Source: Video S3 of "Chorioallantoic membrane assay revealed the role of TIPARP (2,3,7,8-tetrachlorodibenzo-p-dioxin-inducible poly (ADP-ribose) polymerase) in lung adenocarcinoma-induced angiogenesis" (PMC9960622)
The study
The authors place human lung adenocarcinoma cells on the CAM, the vascularised respiratory membrane of the chick embryo, in fertilised hen eggs, and use it to examine tumour invasion and blood vessels. Cells go on at embryonic day 10 and grafts are analysed at day 15.

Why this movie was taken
It shows a CAM carrying A549-OKS cells, which are A549 cells retrovirally transduced with OCT3/4, KLF4 and SOX2. Companion movies show a CAM given medium only and one carrying control A549-GFP cells. Blood flow was filmed in the egg with a TOKU Capillaro magnifying camera, which makes moving red blood cells visible. No fluorescent marker is described for this filming; colours appear natural. The paper describes the transplanted cells as a white mass. Single view; a label reading "high power field" appears in the last usable frame, suggesting a higher-magnification section. The exact day of filming (probably day 15), frame interval and scale are not given.

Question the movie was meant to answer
What do the vessels on and around the graft look like, and how does blood move through them?

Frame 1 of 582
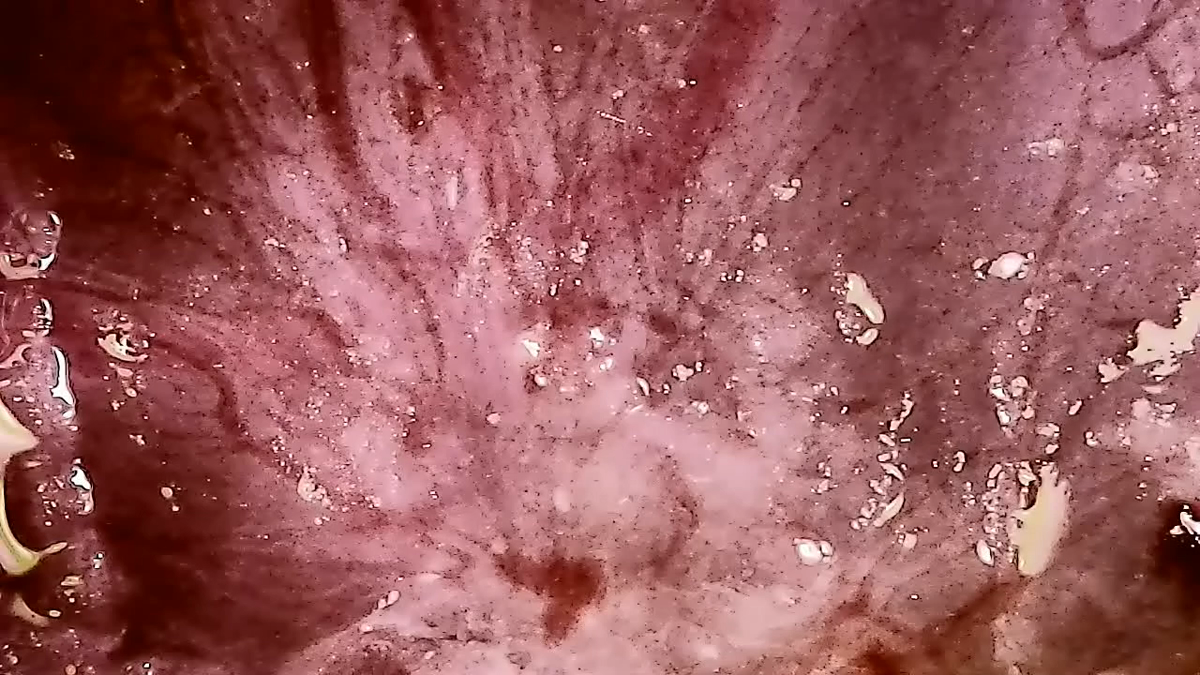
The chick embryo's heart drives blood through the chorioallantoic membrane, its main respiratory organ until it starts breathing air with its lungs. Allantoic arteries bring oxygen-poor blood into the membrane's mesoderm, a dense capillary plexus, which by day 14 lies at the surface of the chorionic epithelium against the shell membrane (PMC12893948), exchanges gas through the shell, and veins return the oxygenated blood (PMC4568027). Onto this bed the authors placed A549 cells carrying OCT3/4, KLF4 and SOX2, reprogramming factors that can shift cells toward a more plastic, stem-like state. The movie asks how the host's vessels are arranged around such a graft and whether blood moves through them; haemoglobin in the chick's nucleated red cells supplies the contrast.

The graft is probably the pale, opaque tissue on which many blood-filled vessels converge like spokes, while the neighbouring membrane has a diffuse blush, as expected of the capillary plexus, crossed by only a few faint vessels. This radial pattern fits host vessels growing or being remodelled toward tumour signals such as VEGF, but contraction of the membrane around the graft could also pull existing vessels inward. A dense, irregular patch of blood within the pale tissue may be a haemorrhage or a pooled, dilated vessel. One frame cannot show whether any of these vessels is perfused, or distinguish arteries from veins.

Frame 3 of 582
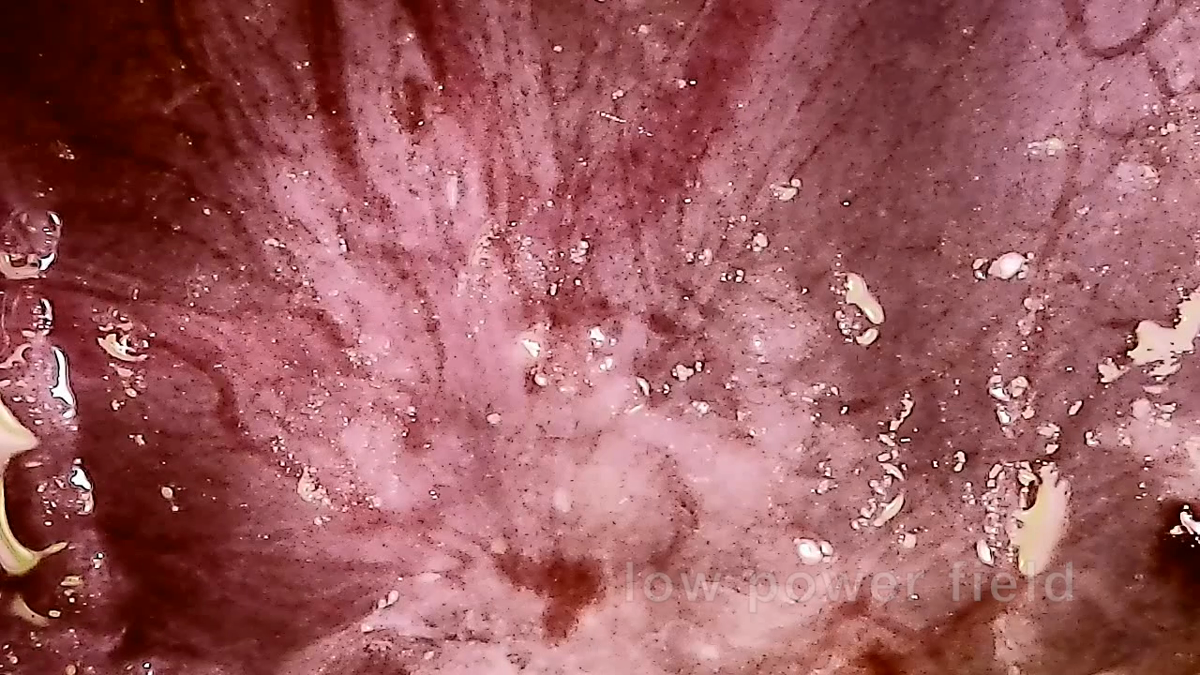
The graft's blood supply does not visibly change over these three frames: the converging vessels keep their paths and calibre, and the irregular patch of blood keeps its outline, so it neither spreads nor clears in this short time. That does not mean the blood is still. A vessel densely packed with red cells can look constant while blood streams through it, because one cell replaces another of the same haemoglobin content. The caption now marks this as the low-power section, suited to vessel layout more than to following individual cells.

The membrane away from the graft is less sparse than I suggested: its fine vessels, now rendered more crisply, branch and join into a loose polygonal mesh at its far edge. They were probably there already, since vessels cannot grow this fast. The mesh contrasts with the near-parallel vessels running into the graft, consistent with local remodelling or traction, though this view cannot separate the two.

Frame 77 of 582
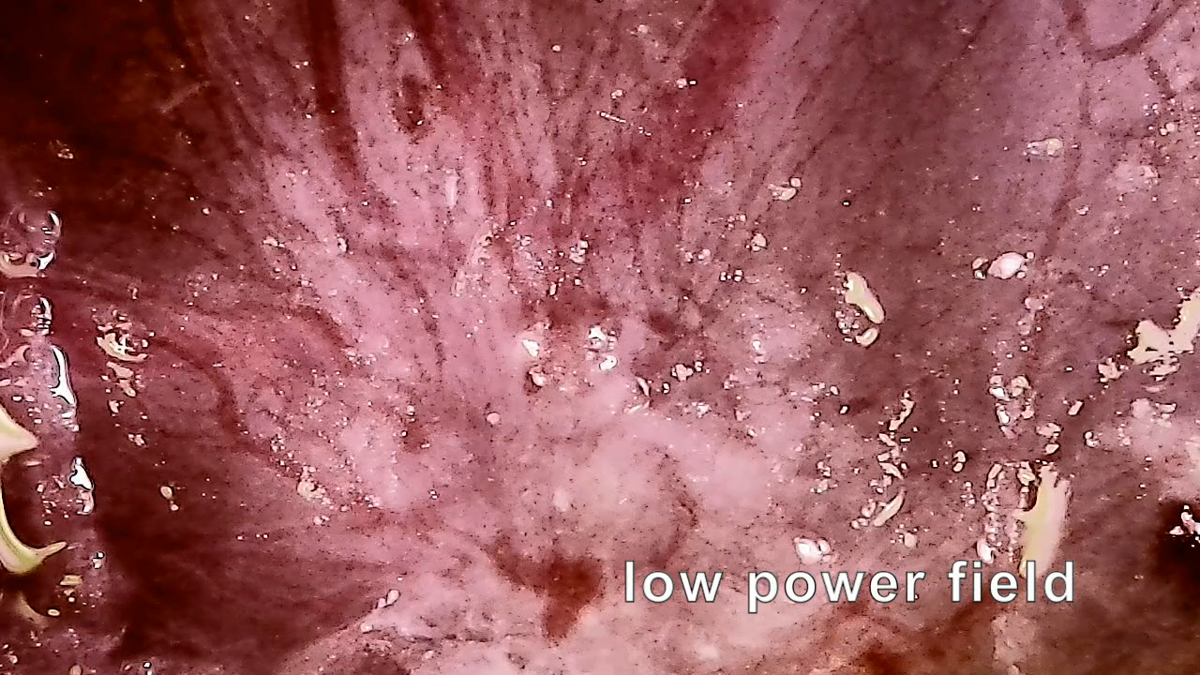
The chick's heart is perfusing the graft bed: the grain of red cells moves in a consistent direction along many of the converging vessels. A group of narrow, near-parallel vessels on one side of the fan carries red cells away from the graft, while slender vessels elsewhere in the fan carry them inward, so feeding and draining vessels share the same fan. The membrane's polygonal mesh is flowing too. Vessel paths and widths meanwhile hold steady, so the constant outline of these vessels hides continuous exchange of the cells inside them. The patch of blood shows no directed movement and keeps its outline, so active bleeding is unlikely; it is probably clotted blood or a stagnant pool.

The converging vessels are conspicuous around the graft and fade toward its palest part, but a short vessel crossing the edge of that part carries a clear stream of red cells, so the pale tissue is not cut off from flow. A thin, dark curve skirting a rounded nodule beside the patch shows no stream I can follow. The nodule may be a compact tumour-cell mass, and opaque cells could hide vessels running beneath or through it.

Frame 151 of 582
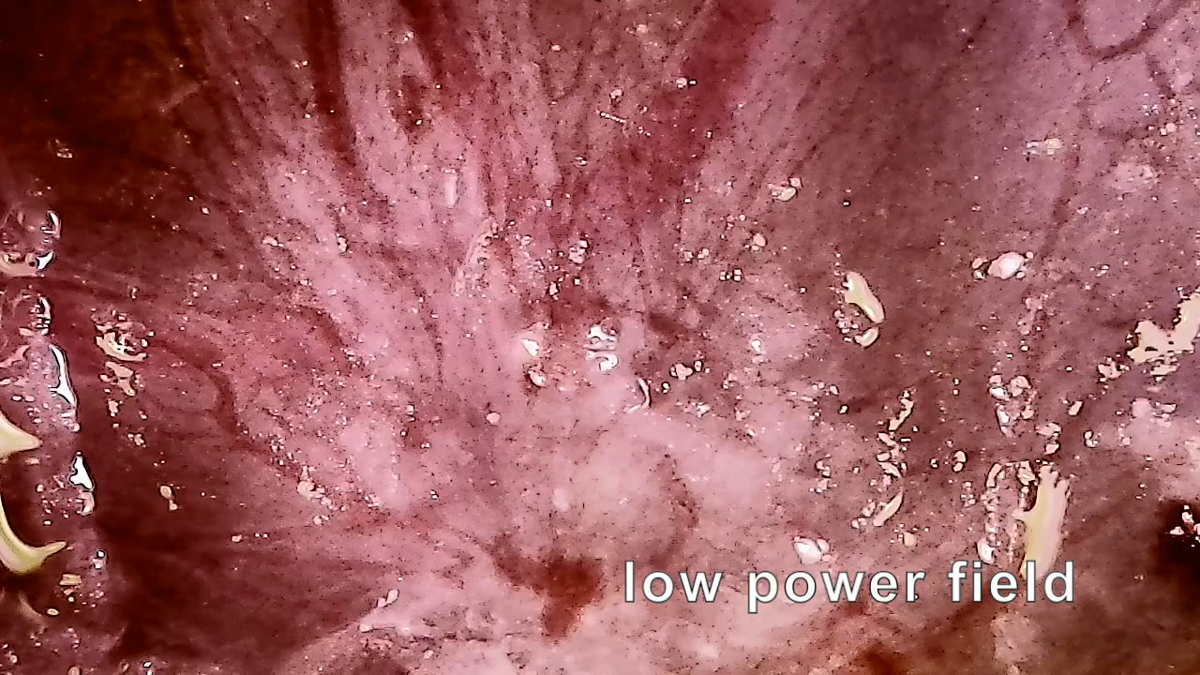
Blood keeps streaming through the graft's fan of vessels in the same directions as before, without visible change in their courses or widths. A dark, relatively wide vessel at one side of the fan brings red cells toward the graft, while the narrow, near-parallel group on the other side continues to carry them away. The arterioles and venules therefore show no large change in tone over this stretch, and the steady widths go with ongoing flow. The patch of blood neither spreads nor clears and still has no stream within it.

The vessels' shapes bear on how the pattern arose. On one flank of the graft, some vessels bend and curve as they approach the pale tissue, unlike the straighter, near-parallel ones on an adjacent side. A membrane pulled evenly inward would tend to straighten its vessels along the line of pull, so these curved paths weaken uniform traction as the whole explanation. Local growth and remodelling probably contribute, but uneven traction or the membrane's original branching could also leave such curves.

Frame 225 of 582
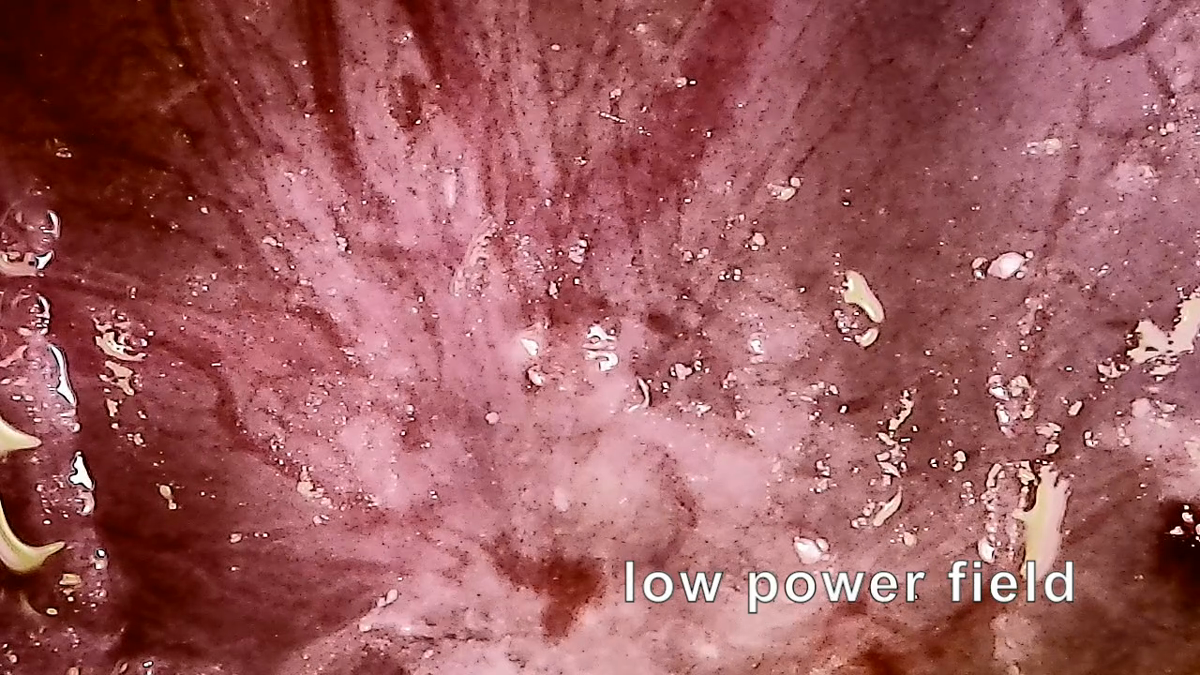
The graft's circulation keeps running at a steady pattern. The dark feeding vessel and slender inward vessels beside it carry red cells toward the graft, and the near-parallel group carries them away; at least one draining vessel also runs outward among the feeders near the pale tissue, so the two kinds are interleaved rather than sorted to opposite sides. The blood patch keeps its outline, and the small curve around the pale nodule stays in place without a stream I can follow. In the membrane beside the graft, one slender vessel looks slightly fainter or sharper from moment to moment, but nothing travels along it in a consistent direction, so flow in that vessel is not shown.

The diffuse blush around this vessel also persists, so the capillary plexus probably keeps roughly the same volume of blood, without obvious blanching or congestion. That argues against a large shift of blood between graft and neighbouring membrane during filming. The fine dark specks scattered over the tissue mostly hold their positions and ignore vessel boundaries, so they should not be read as circulating red cells; the flow shows instead as a moving grain confined to the vessels.

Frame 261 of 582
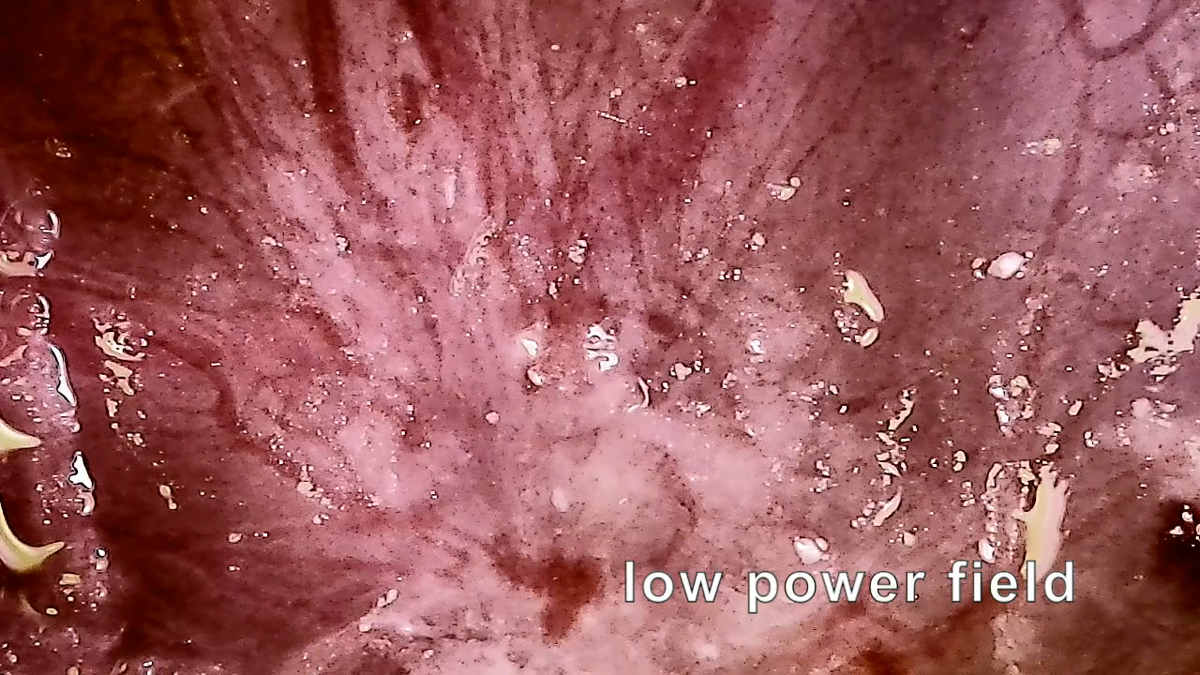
Red cells continue through the graft's feeding and draining vessels in unchanged directions, while the vessels on its curved flank and the straighter ones beside them keep their courses and widths. The blood patch also keeps its outline.

The converging vessels differ from one another. Several are narrow and dark, while one broad, soft-edged band running toward the graft is lighter, and may be a wide vessel or a strip of dense capillaries. In the chorioallantoic membrane, arteries carry oxygen-poor blood in and veins return oxygenated blood (PMC4568027), which is usually brighter, so the band could be a draining vein. Its contents show no direction I can trust, perhaps because it lies deep or its cells are packed too densely to follow. The dark, relatively wide vessel on the far side of the fan does carry blood inward, which fits an artery, and the near-parallel group beyond the band carries blood outward, which fits venous drainage. Vessel depth, overlying pale tissue and uneven lighting also alter tone, so direction is the firmer guide.

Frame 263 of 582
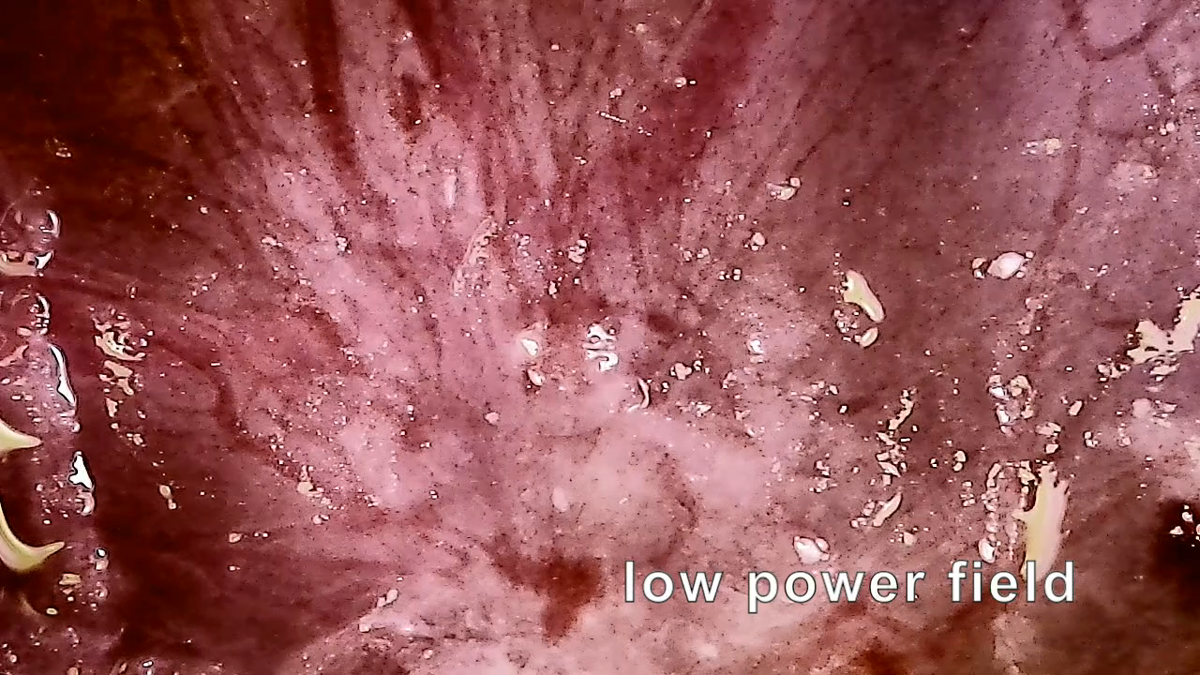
The graft's circulation keeps the same layout across these two frames: the converging vessels, the lighter band and the blood patch all keep their places and widths. The grain inside the clearer vessels shifts one step in the directions already established, but a single step is too short to reveal any change in flow. A slender vessel approaching the graft beside the lighter band looks darker and more continuous now; the surrounding tissue texture sharpens along with it, so image rendering probably accounts for this, though a passing cluster of red cells could add to it.

A second, much smaller dark spot sits in the tissue near the band's inner end, and it too keeps its outline. It could be a small pool of blood outside the vessels, or a short stretch where a vessel widens or turns down into the tissue. If it is extravasated blood, the graft bed may have leaked at more than one site, as fragile new tumour vessels often do elsewhere, but handling during grafting could also leave such spots.

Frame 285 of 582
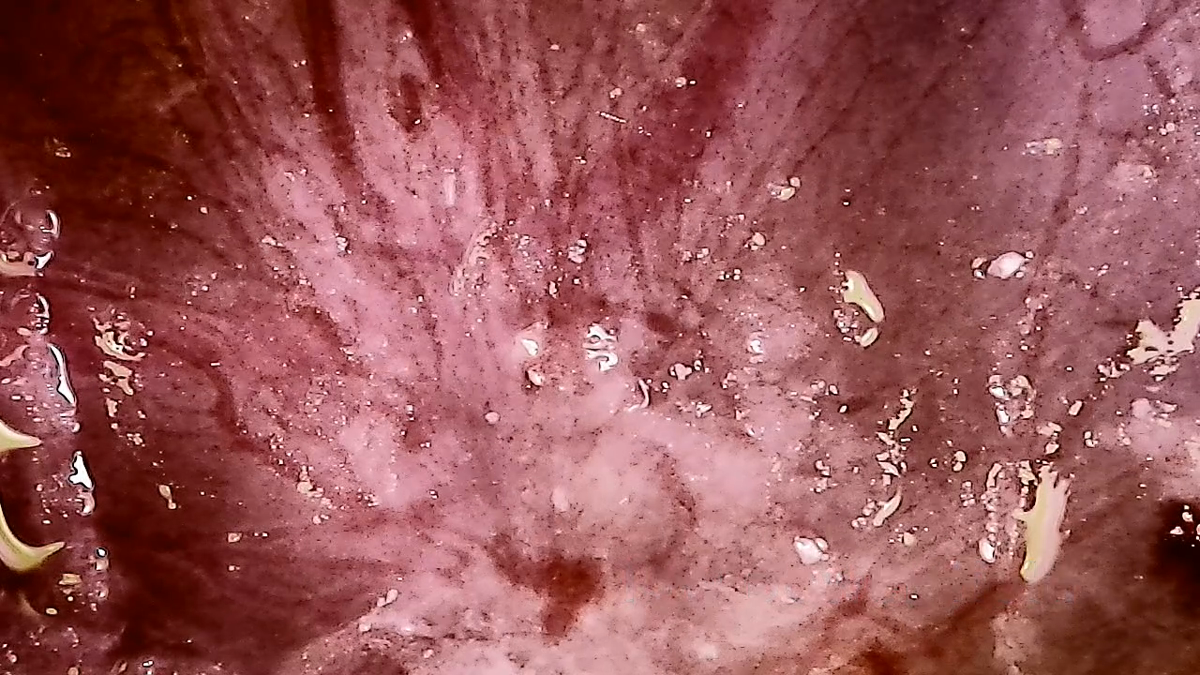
Blood still flows inward and outward through the graft's fan as the low-power section ends: the dark feeder, the near-parallel draining group and the membrane's mesh keep the directions they have held throughout. The converging vessels, both dark spots and the curve around the nodule keep their places and widths. Because the blood patch neither spreads nor fades, there is no sign of active bleeding.

The lost caption uncovers tissue beyond the nodule, on the side opposite most of the converging vessels. There, a broad, blood-coloured band with ragged edges runs obliquely along the border of the pale tissue, and a few short, faint streaks lie between it and the blood patch. The band was partly visible before, so it is not newly filled. I can follow no stream in it, unlike the fan's vessels, and with its uneven edges this makes blood outside the vessels somewhat more likely, although a deep host vessel skirting the graft remains possible. Either way, the fan of vessels is lopsided, with far fewer distinct vessels here.

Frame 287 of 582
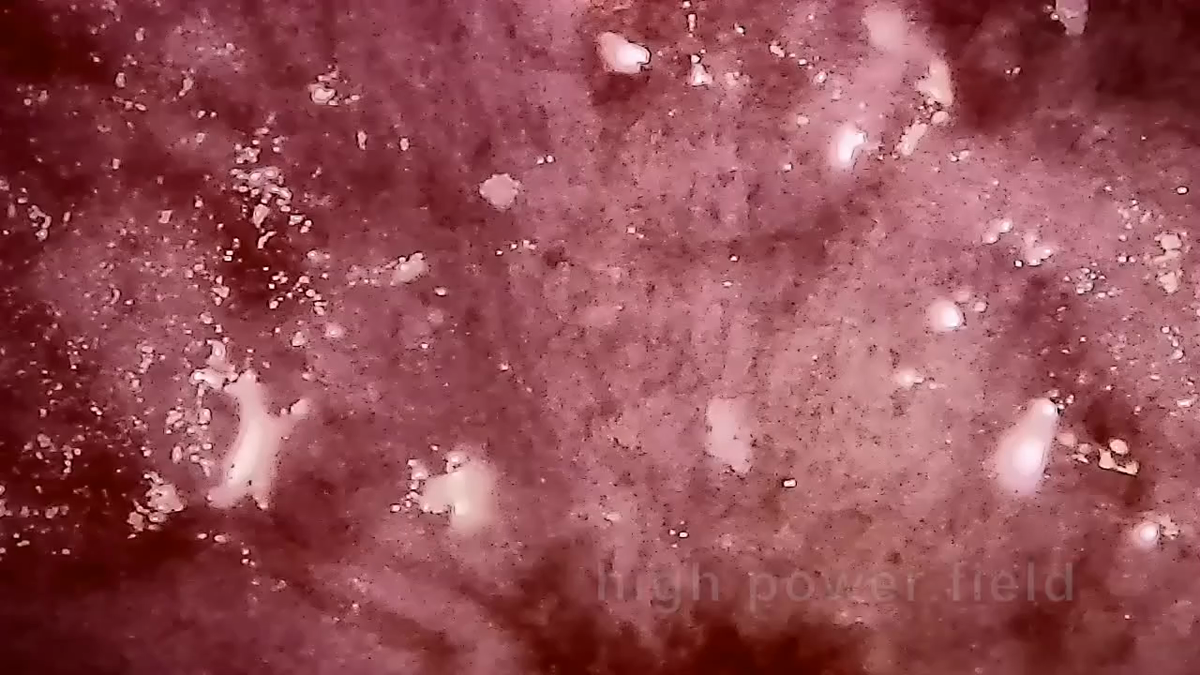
The graft's circulation has not been rearranged: the movie cuts to its high-power section, so the difference from the last view is not a vascular response. At this scale, roughly three times larger, the pale tissue carries few sharply bounded vessels. It shows a diffuse blush with faint, near-parallel streaks and a soft, dark band crossing it, probably small vessels blurred by overlying tumour cells or membrane. By its place above the blood patch, this band is probably the short vessel at the edge of the palest tissue that carried red cells at low power.

A ragged, blood-dark area borders the pale tissue, with several streaks slanting toward it. Its position relative to two small surface marks and to the soft band matches the earlier blood patch, enlarged. Its uneven edge fits pooled or leaked blood better than a single intact vessel. The first high-power frames repeat one camera image, so they say nothing about flow at this scale yet.

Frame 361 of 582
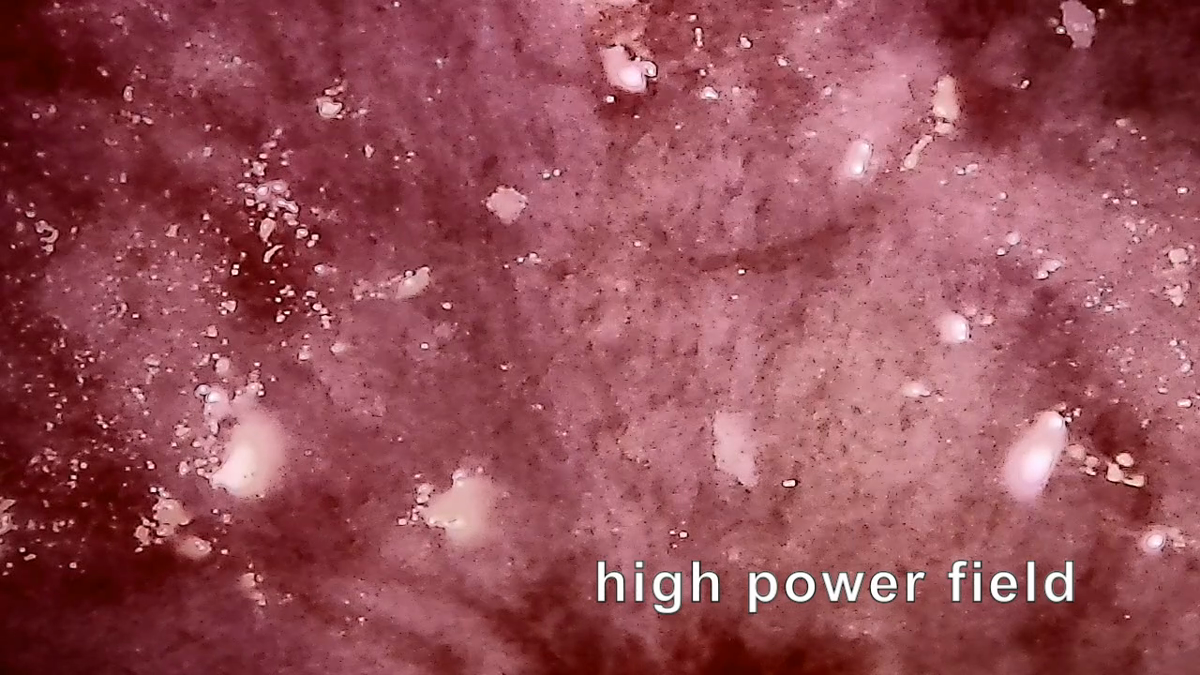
Red cells stream along the dark curve crossing the pale tissue, showing that it is a perfused vessel. They travel along its length toward the side where most host vessels converge, and several smaller vessels feed into it. One winds in from the side as a tight hairpin loop, where blood climbs one limb and descends the other before passing on toward the curve. Another rises out of the palest tissue to join it. The curve is therefore a collecting vessel within the graft. Blood moves about two to three times faster in its narrow tributaries than in its wide middle part, as expected when the stream enters a larger cross-section.

Fine vessels within the palest tissue also carry red cells, more slowly and mostly in the opposite direction, into the tissue. Some of the near-parallel streaks flow in opposing directions side by side, as feeding and draining vessels would. The ragged blood-dark border has no directed movement and neither spreads nor clears. The whole field drifts slowly one way, which suggests settling of the membrane, embryo or camera, and the bright patch that rounds up is wet-surface glare, not tumour cells changing shape.

